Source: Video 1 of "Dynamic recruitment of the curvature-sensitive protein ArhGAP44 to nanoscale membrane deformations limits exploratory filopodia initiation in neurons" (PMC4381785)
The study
The authors culture primary rat hippocampal neurons and ask how the formation of exploratory filopodia, thin actin-containing protrusions on dendrites, is controlled. They change the level or activity of ArhGAP44, a GTPase-activating protein for Rac1 and Cdc42 with a curvature-sensing N-BAR domain, and film how dendritic protrusions behave over time.

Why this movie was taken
It is an example from the time-lapse analysis of dendritic protrusions, in a neuron for which only a fluorescence marker is listed as transfected (at 11 days in vitro, imaged 24 h later); no ArhGAP44 manipulation is mentioned. The marker is not named; it is shown in grey and makes the cell shape visible. Single panel: a stretch of dendrite with a protrusion. Spinning-disc confocal microscopy; one frame every 60 s, 44 frames, printed clock 0 to 43 min. Scale bar 2 µm.

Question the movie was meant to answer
How does a dendritic protrusion behave over tens of minutes: does its length, shape or position change, and does it persist or not?

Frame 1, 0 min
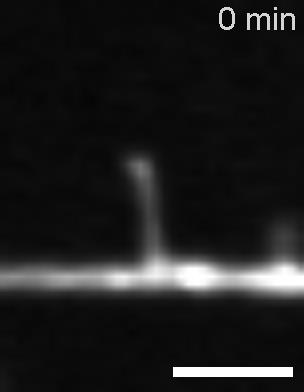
A young hippocampal dendrite is carrying a slender protrusion about 1.8 µm long, already formed when filming starts. Its thin shaft rises almost perpendicular to the dendrite from a flared base and ends in a slightly broader, bent tip. It could be an exploratory filopodium or an immature, thin spine; at 12 days in vitro neurons carry both, and one frame cannot separate them. A second, shorter and fainter protrusion stands farther along the dendrite.

In other work on cultured neurons of about this age, dendritic filopodia contain branched actin and filaments of mixed polarity instead of one tight parallel bundle; actin polymerises against the membrane at the tip, while myosin II, enriched at the base, drives rearward flow [PMC9998662]. Rac1 and Cdc42 promote actin assembly. ArhGAP44 switches off both [PMC10129027], and its curvature-sensing N-BAR domain could direct this to bent membrane. No such manipulation is mentioned here, so this neuron should show unperturbed behaviour.

The marker fills out the cell's shape, so brightness probably tracks local volume: the dendrite's bright swellings are likely thicker stretches, perhaps holding organelles, and the dim shaft holds little cytoplasm. The wider tip might be a nascent head or simply a folded end. No synaptic partner is labelled. The movie will test whether actin turnover lengthens, bends, moves or withdraws this protrusion, or leaves it standing.

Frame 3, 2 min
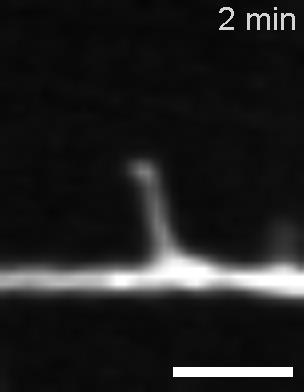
The protrusion's root and shaft fill while its tip draws back slightly, by just under 0.1 µm. The base shifts roughly 0.2 µm along the dendrite toward the neighbouring swelling, while the dendrite's own bright landmarks barely move. The tip follows less, so the shaft now leans. The shift is already slight at 1 min. By 2 min the flare has broadened and merged with the swelling into a mound, and the shaft is nearly twice as bright, so cytoplasm has probably moved from the dendrite into both.

A likely cause is branched actin growing at the foot of the protrusion and pushing the membrane out on one side. Brief tension drawing the tip back is an alternative: in other work on dendritic filopodia, Arp2/3 lies along the length and at the tip, while myosin II is enriched at the base [PMC9998662], so both are plausible here. A swelling, perhaps an organelle, pressing outward is another possibility. Part of the brightening may come from a focus change, since the whole dendrite brightens a little as the second protrusion dims.

The bent tip persists and looks more compact, but that does not establish a spine head.

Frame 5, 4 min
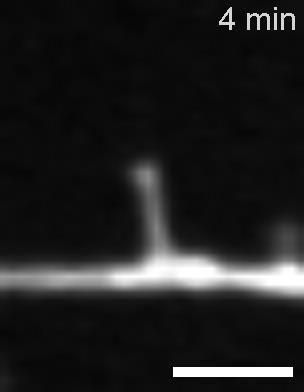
The dendrite's membrane beside the root now bulges as a distinct, flat-topped shoulder, while the protrusion's own foot moves back about 0.1 µm and the shaft stands more upright. Little changes until 3 min; most of the rearrangement falls in the following minute. The earlier base shift therefore looks like a partly reversible wobble rather than steady travel along the dendrite, and the mound is better read as a neighbouring bulge that had blended with the flare.

The root is probably held by a pliable actin network whose local assembly and disassembly move it back and forth. The shoulder could be a patch of branched actin pushing the membrane outward, possibly a precursor to another protrusion, or an organelle-filled swelling; the volume marker cannot distinguish these.

The main protrusion changes length by less than about 0.1 µm, so growth and withdrawal remain nearly balanced. Its tip keeps its small enlargement. The second protrusion brightens, but a focus shift could explain that.

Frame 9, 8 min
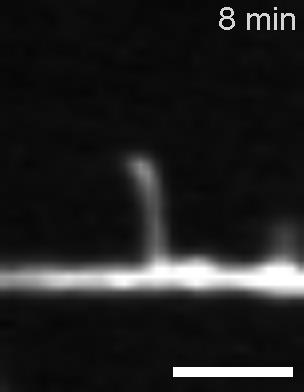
The membrane bridge between the protrusion's root and the neighbouring swelling has drawn back, leaving the protrusion on its own narrower foot. The step is abrupt: the shoulder is still joined to the root at 5 min, but by 6 min a notch separates them. The notch partly refills by 8 min, so this is not a completed separation. Local disassembly of branched actin, letting membrane tension flatten the bulge, would fit this speed; cytoplasm or an organelle shifting within the dendrite is an alternative. The shoulder has not grown into a new protrusion, which weakens that idea from 4 min.

At the other end, the tip advances by about 0.1 µm, mostly by 5 min, then holds. This only restores the reach it had at the start, undoing the slight withdrawal of 2–4 min, and the shaft dims as it happens, so root, shaft and tip have largely relaxed together. The upper shaft curves and the compact knob becomes a tapered hook. That favours a bent, flexible filopodial end over a stable spine head, although a tilt out of the focal plane could also reshape it. Assembly may have outpaced retrograde flow briefly, or a transient pull may have been released.

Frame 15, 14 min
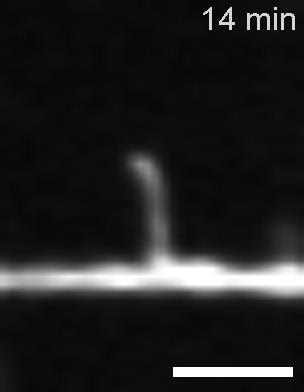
The protrusion has entered a standing phase: its length and tip position stay essentially constant for six minutes, so the brief advance before 8 min did not continue. The hooked end also persists, flexing only slightly. A bend that lasts this long suggests the tip is held, perhaps by adhesion to the substrate or a neighbouring process, or by a stably curved actin core. None of these is labelled, and balanced assembly and retrograde flow could hold the length without any anchor.

The root remains the more active part. The shoulder beside it flattens around 9–10 min and rises again by 12–13 min; then, within the last minute, the foot broadens and the bridge between them refills. The notch was thus a reversible fluctuation, consistent with a branched actin network repeatedly assembling and disassembling, or with cytoplasm shifting inside the dendrite.

The second protrusion fades, mainly by 11 min, and stays faint; it may be thinning, or leaving the focal plane.

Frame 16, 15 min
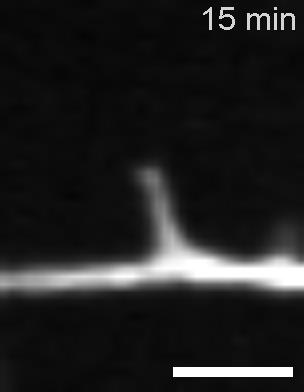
The standing phase ends abruptly. Within one minute, the protrusion's root widens into a broad cone that takes in the neighbouring shoulder, while the tip withdraws by about 0.2 µm. The foot shifts a similar distance toward the shoulder, so the shaft leans again as it did at 2 min, but with a larger change at the base. The lower shaft brightens and thickens, so cytoplasm has probably entered it, and the hook becomes shorter and blunter.

Branched actin expanding at the root could widen the base while retrograde flow or disassembly wins at the tip. Pulling is an alternative: the dendrite's far side also draws in by about 0.1 µm toward the protrusion, from the root past the shoulder toward the second protrusion, while the dendrite on the other side of the root stays put. Tip and dendrite thus approach each other, as though the cortex were under tension. A contracting actin core could do this if the tip resisted, but the tip has moved too, which weakens the anchored-tip idea from 14 min. A shift of the whole field would not move one stretch alone, but a small tilt of the protrusion and dendrite could account for part of the apparent shortening.

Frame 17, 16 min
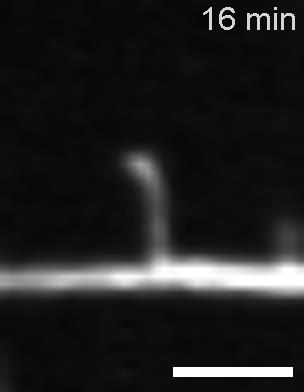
The protrusion reverses nearly all of the previous minute's change. The broad cone at its root collapses to a narrow foot, which moves back about 0.2 µm. The shaft stands upright again, thin and dim, as the tip moves out by a similar distance and regains its hook. My 15 min note was therefore too strong: the standing phase was interrupted by a brief excursion, not ended.

Actin polymerisation could extend a tip this far in a minute, but root, shaft and hook recover together, and the dendrite's far side also relaxes outward. That coordination fits the release of a transient pull, with a curved, elastic actin core springing back, better than separate regrowth at the tip. Rapid loss of branched actin at the root could contribute, letting the cone flatten and cytoplasm drain from the lower shaft. A brief tilt or focus change at 15 min remains possible, especially as the second protrusion also looks sharper now.

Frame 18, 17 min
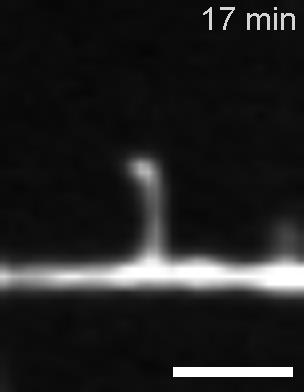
The protrusion's root keeps moving after the recoil: its foot shifts another 0.1 µm or so away from the neighbouring shoulder and widens again, now mostly on the side facing away from it. The shoulder rises as its own low bulge, with a shallow dip between the two. Root and shoulder can therefore swell as separate patches, whereas at 15 min they rose as one cone. Local branched-actin assembly at each site would fit, as would cytoplasm or an organelle redistributing within the dendrite, whose bright stretches have also shifted.

A passive spring-back should have settled, so elastic release alone, which I favoured at 16 min, now looks incomplete; continuing actin turnover or renewed pulling probably contributes.

The tip draws back by about 0.1 µm and its hook becomes a brighter, more compact knob. The end has probably folded or gathered cytoplasm, or tilted slightly. It has changed between hook and knob before, so this is weak evidence for a spine head.

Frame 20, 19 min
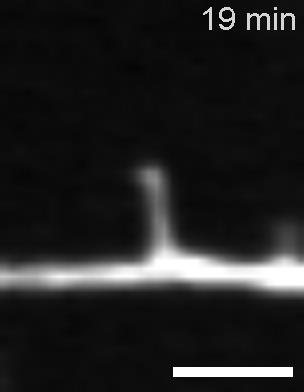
The protrusion repeats its 15 min excursion. At 18 min its foot narrows, the tip reaches out by about 0.1 µm and the shaft bows smoothly. Within the next minute the tip withdraws by 0.2–0.3 µm, while the root swells into a cone that swallows the neighbouring shoulder. The foot moves toward the shoulder in both minutes, about 0.2 µm in total, and this time the tip follows. The knob seen at 17 min dims and shrinks, again arguing against a stable spine head.

The dendrite's far side also draws in beneath the root, as it did at 15 min, while the second protrusion keeps its position and brightness. A stage or general focus shift is therefore less likely than I allowed at 16 min, although local tilt remains possible. Probably a contractile or retrograde-flowing actin core intermittently pulls tip and dendritic cortex toward each other. Branched actin spreading at the root, with cytoplasm filling it, could equally raise the cone as the tip disassembles.

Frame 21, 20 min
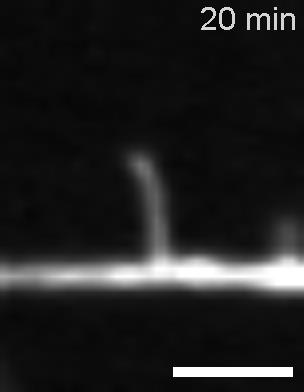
The protrusion springs back again within a minute, completing a second pull-and-release cycle like that of 15–16 min. Its tip moves out by about 0.2 µm, recovering the whole of the last withdrawal, while the cone at the root collapses to a narrow foot that shifts about 0.1 µm away from the shoulder. The shaft becomes dimmer and bows smoothly into the tip, and the shoulder stands apart as a low bulge, so cytoplasm has probably drained from the cone into the dendrite.

The dendrite's far side relaxes beneath root and shoulder, so the stretch is again in line with its neighbours. Tip, root and dendrite have now reversed together twice, while the second protrusion barely changes, which favours intermittent tension along a flexible actin core. Tip polymerisation coupled to loss of branched actin at the root, or a local tilt, could look similar. The excursions produce no lasting shortening so far: the filopodium persists while its root and shape fluctuate.

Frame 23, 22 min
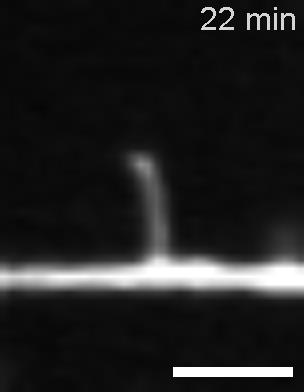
The protrusion goes through a third, weaker version of its pull-and-release cycle and ends at the length it had at 20 min. At 21 min its tip draws back by about 0.1 µm and gathers into a brighter knob, while the root swells into a small cone; a minute later the tip is out again with its hook and the cone has lowered. The foot stays broader than at 20 min and the neighbouring shoulder remains separate, so the root does not fully reset.

Tip and root again change together, which fits brief tension along a flexible actin core. The step is close to the frame-to-frame jitter, though, and local actin turnover at each end could also produce it. The knob has come and gone within a minute, so it is probably folding or a cytoplasmic pulse rather than a growing spine head.

The second protrusion fades sharply at 22 min as the dendrite's brightness evens out, so a focus change may contribute; thinning remains possible.

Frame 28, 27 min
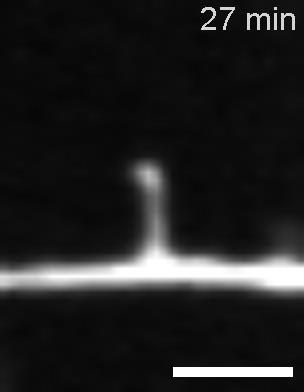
The protrusion pauses its pull-and-release cycle for four minutes, then enters another pull. From 22 to 26 min its length, bowed shaft and hook barely change. In the last minute the tip draws back by about 0.15–0.2 µm and gathers into a bright knob, while the root swells into a tall cone and the shaft straightens. The dendrite arches toward the protrusion, its far side drawing in beneath the root.

A straighter shaft and an arched dendrite fit tension along the actin core, probably from retrograde flow or myosin. Branched-actin growth at the root with disassembly at the tip could also raise the cone, but explains the arching less directly; local tilt remains possible. Unlike at 15 and 19 min, the foot does not move toward the shoulder, so sideways travel is not essential to the excursion. The unequal gaps suggest intermittent episodes, so "cycle" implied too much regularity. Whether this pull reverses is not yet visible.

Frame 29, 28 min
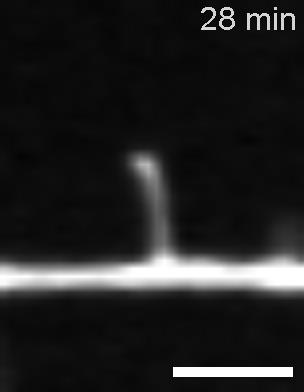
The pull reverses within a minute, so the filopodium again regains its reach instead of collapsing. Its tip moves out by about 0.15 µm, recovering most or all of the last withdrawal, and the knob opens into a hook though it stays fairly bright. The tall cone at the root shrinks to a small foot while the shaft dims and bows. Cytoplasm has probably drained back into the dendrite, whose arch flattens toward a straighter line, with only a faint indentation left on its far side.

Shaft bowing and dendrite straightening together fit the release of tension along a flexible actin core. Tip polymerisation with loss of branched actin at the root could look similar, and a local tilt is not excluded. The foot also slides about 0.1 µm toward the second protrusion, so the root is not simply returning to a fixed anchor point. The protrusion is again about 1.8 µm long, close to its starting length.

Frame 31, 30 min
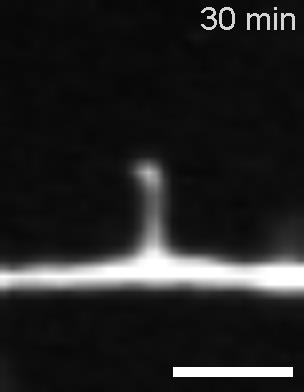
The filopodium is pulled back again, only three minutes after the last pull. It first holds its reach for a minute, with a slightly longer hook and a smoothly bowed shaft. Then, between 29 and 30 min, its tip withdraws by about 0.15 µm, the hook shortens into a blunt knob, and the root swells into a tall cone as the lower shaft brightens, so cytoplasm has probably entered it.

The foot slides a little over 0.1 µm away from the second protrusion, undoing its shift at 28 min and coming almost beneath the tip. The shaft straightens and the dendrite arches toward it, its far side slightly indented, which again suggests tension along the actin core, perhaps from myosin or retrograde flow. A taut shaft would draw a pliable root into line with the tip, so some of the foot's wandering may follow tension. Branched-actin growth at the root with tip disassembly, or local tilt, remains possible. Release is not yet visible.

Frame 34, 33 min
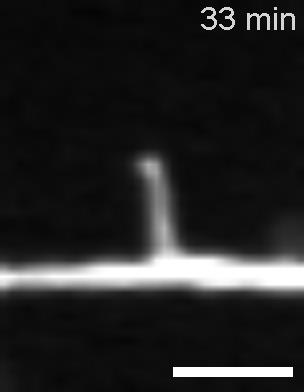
The filopodium lets go, is pulled again and lets go once more, so the 30 min withdrawal does not last. By 31 min its tip is out by about 0.1 µm and its root cone has shrunk. At 32 min the tip is back, the cone is broad enough to take in the neighbouring shoulder, and the dendrite arches toward it with its far side drawn in. By 33 min the reach is regained and the arch flattens. Pulls now come every two to three minutes, perhaps from more frequent bursts of contractility or retrograde flow, still without net shortening.

The foot slides about 0.1 µm toward the second protrusion in each release and barely back during the pull, so the shaft ends up leaning. This only partly supports my 30 min idea that tension aligns root with tip; local actin remodelling probably also moves the root. Unlike earlier releases, the shaft stays fairly straight and bright, so cytoplasm may remain in it, although a local tilt is possible.

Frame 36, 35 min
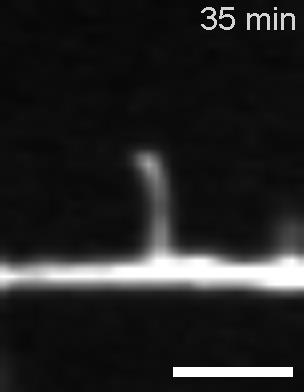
The filopodium finishes relaxing from its last pull: it holds its reach, with the tip advancing by less than 0.1 µm, while its shaft thins and bows again. By 34 min the middle of the shaft has dimmed while its lower part stays bright; by 35 min the lower part has dimmed too and the blunt tip has opened into a longer hook. The cytoplasm that seemed to linger at 33 min has therefore probably drained toward the dendrite, more slowly than the tip recovered.

The foot moves back about 0.1 µm, away from the second protrusion, mostly by 34 min, so the shaft loses its lean. It does so without a visible pull, opposite to the direction I linked to release at 33 min, which favours local actin remodelling at the root over a fixed response to tension.

The second protrusion brightens and the dendrite swells beneath it, as the stretch next to the shoulder narrows. Cytoplasm or an organelle may have shifted along the dendrite, although local refocusing could contribute.

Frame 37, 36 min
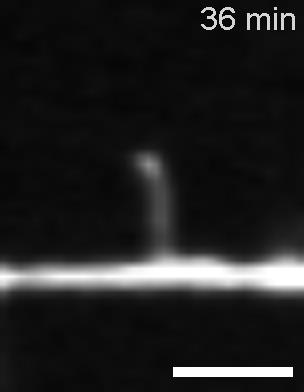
The filopodium holds its full reach while its shaft appears to keep emptying. The tip stays in place and the bow remains, but the lower shaft, still fairly bright at 35 min, dims to match the middle, and the root cone flattens into a low foot. Cytoplasm has probably continued draining into the dendrite, so the shaft's volume can fall without the protrusion shortening, as expected if an actin core, rather than its filling, sets the length.

The end now stands out as a compact knob, mainly because the shaft next to it has dimmed; the knob itself is no brighter, so this is not evidence of a growing spine head. Unlike the knobs seen during pulls, it comes without tip withdrawal or a raised root.

The second protrusion nearly disappears while the dendrite beneath it stays swollen. Its brightening at 35 min was therefore probably largely a focus effect, and a focus shift may exaggerate the shaft's dimming now. The foot's slight move toward it is near frame-to-frame jitter.

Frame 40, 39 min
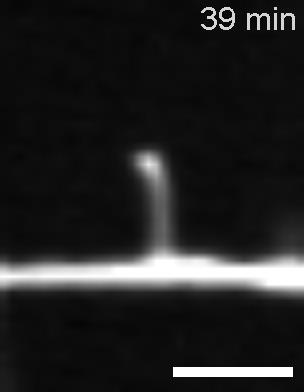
The filopodium rests for another minute, then draws back weakly and recovers, leaving its reach unchanged. Until 37 min the tip and dim, bowed shaft hold. By 38 min the tip has drawn back by less than 0.1 µm, the shaft has straightened and the root has risen into a small cone above a slightly arched dendrite. At 39 min the tip is out again and the bow returns, while the foot stays nearly in place. The small cone does not collapse this time, so tip and root do not recover together as they did earlier. Brief tension along the actin core remains possible, but a step this small could equally come from local actin turnover or tilt.

The shaft brightens during the withdrawal and stays brighter afterwards, so cytoplasm has probably re-entered it; the emptying at 36 min was at most temporary. The knob also brightens further as the tip re-extends, unlike most earlier knobs, which opened or dimmed on release. Material may be gathering there, but one minute cannot establish a spine head. The second protrusion reappears faintly, so refocusing may contribute to both changes.

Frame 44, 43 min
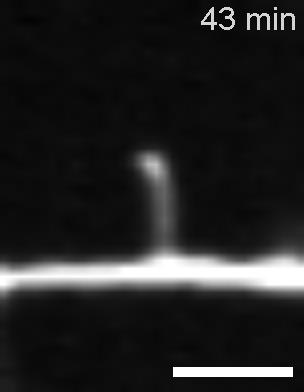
The filopodium ends the movie in another quiet phase, still standing at about 1.8 µm, essentially its starting length. For four minutes its tip, hook and slightly bowed shaft hold, with only a low flare at the root and no arching of the dendrite, so assembly and removal of actin are probably balanced along a stable core. Shifts of less than 0.1 µm are within jitter.

The knob dims by 40 min and recovers only partly at 43 min, so the gathering of material I suggested at 39 min was not sustained. The shaft and parts of the dendrite dim and recover with it, pointing to a focus change at least as much as to cytoplasmic flow.

Over 43 minutes this protrusion persists while its root, bend and filling fluctuate, and its repeated small withdrawals all reverse. It neither collapses nor forms a stable spine head. Intermittent tension remains my preferred explanation, but without actin or myosin labels, local turnover and tilt stay possible, and one protrusion cannot show what is typical.

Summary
A young dendrite carries a thin protrusion whose membrane is probably supported by an actin core, with assembly near the tip roughly balancing retrograde flow and disassembly. The marker fills the cell, so it reports shape and volume, not actin. From 0 to 14 min the protrusion stays about 1.8 µm long. A mild episode at 2–4 min swells its root, fills its shaft and draws the tip back by just under 0.1 µm, all largely undone by 6 min; root and shoulder then separate and rejoin. From 15 min it makes sharper excursions (15, 19, 27, 30 and 32 min; weaker at 21 and 38): the tip withdraws by less than 0.1 to about 0.25 µm, the root rises into a cone, and, in the stronger ones, the dendrite's far side usually draws in. The tip recovers within a minute or so each time, with quiet spells at 22–26 and 39–43 min. Intermittent tension along the core is my preferred guess; local actin turnover or tilt could look similar. The hooked tip alternates with a compact knob, but no stable spine head forms.

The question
For this protrusion the answer is clear: it persists through all 43 min, already present at the start and still standing at the end. Its excursions take up to about 10–15% of its length, without net growth or loss (compare 0, 15, 20 and 43 min). Its shape changes more, as the root widens at 15 min and narrows at 20 min. Tip and foot wander by tenths of a micrometre and finish about 0.2 µm along from where they began, but the shoulder and second protrusion shift about 0.1 µm the same way, so the net travel along the dendrite is only about 0.1 µm. For dendritic protrusions generally the answer is only partial: no birth or complete withdrawal is seen, the second protrusion's fading is confounded by focus, and the mechanism is unlabelled.

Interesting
1. The tip, root and dendrite often deform together (15, 19, 27 min), which could mean tension transmitted along an actin core into the dendritic cortex. The dendrite's far side beneath the root moves toward the protrusion whenever the tip comes back, while the stretch farther away does not. Confidence is good for the coordination, low for the cause. In cortical neurons, myosin II is enriched at the base of dendritic filopodia and blebbistatin lengthens them [PMC9998662]; in other filopodia, twisting and buckling of the actin core can also shorten it and pull [PMC8960877], although here the shaft straightens during most pulls. Fast three-dimensional imaging with F-actin and myosin II markers would test tilt and twist; acute blebbistatin should reduce the pulls if myosin drives them.

2. The root and shoulder reshape repeatedly, which could reflect a branched-actin patch that keeps the foot movable. I am fairly sure of the reshaping, unsure of its origin. CK-666 reduces flaring of dendritic filopodia in cortical neurons, leaving them thin [PMC9998662], so imaging Arp2/3 and an organelle marker, then adding CK-666, would separate branched actin from internal swelling. Adding ArhGAP44 imaging would show whether it visits the curved neck.

3. The knob appears and disappears (17–19, 21–22, 27–28 min), suggesting folding or cytoplasmic pulses instead of spine maturation. Confidence is moderate. Membrane and volume markers, with PSD-95 and a presynaptic label, would distinguish folding, filling and synaptic contact.

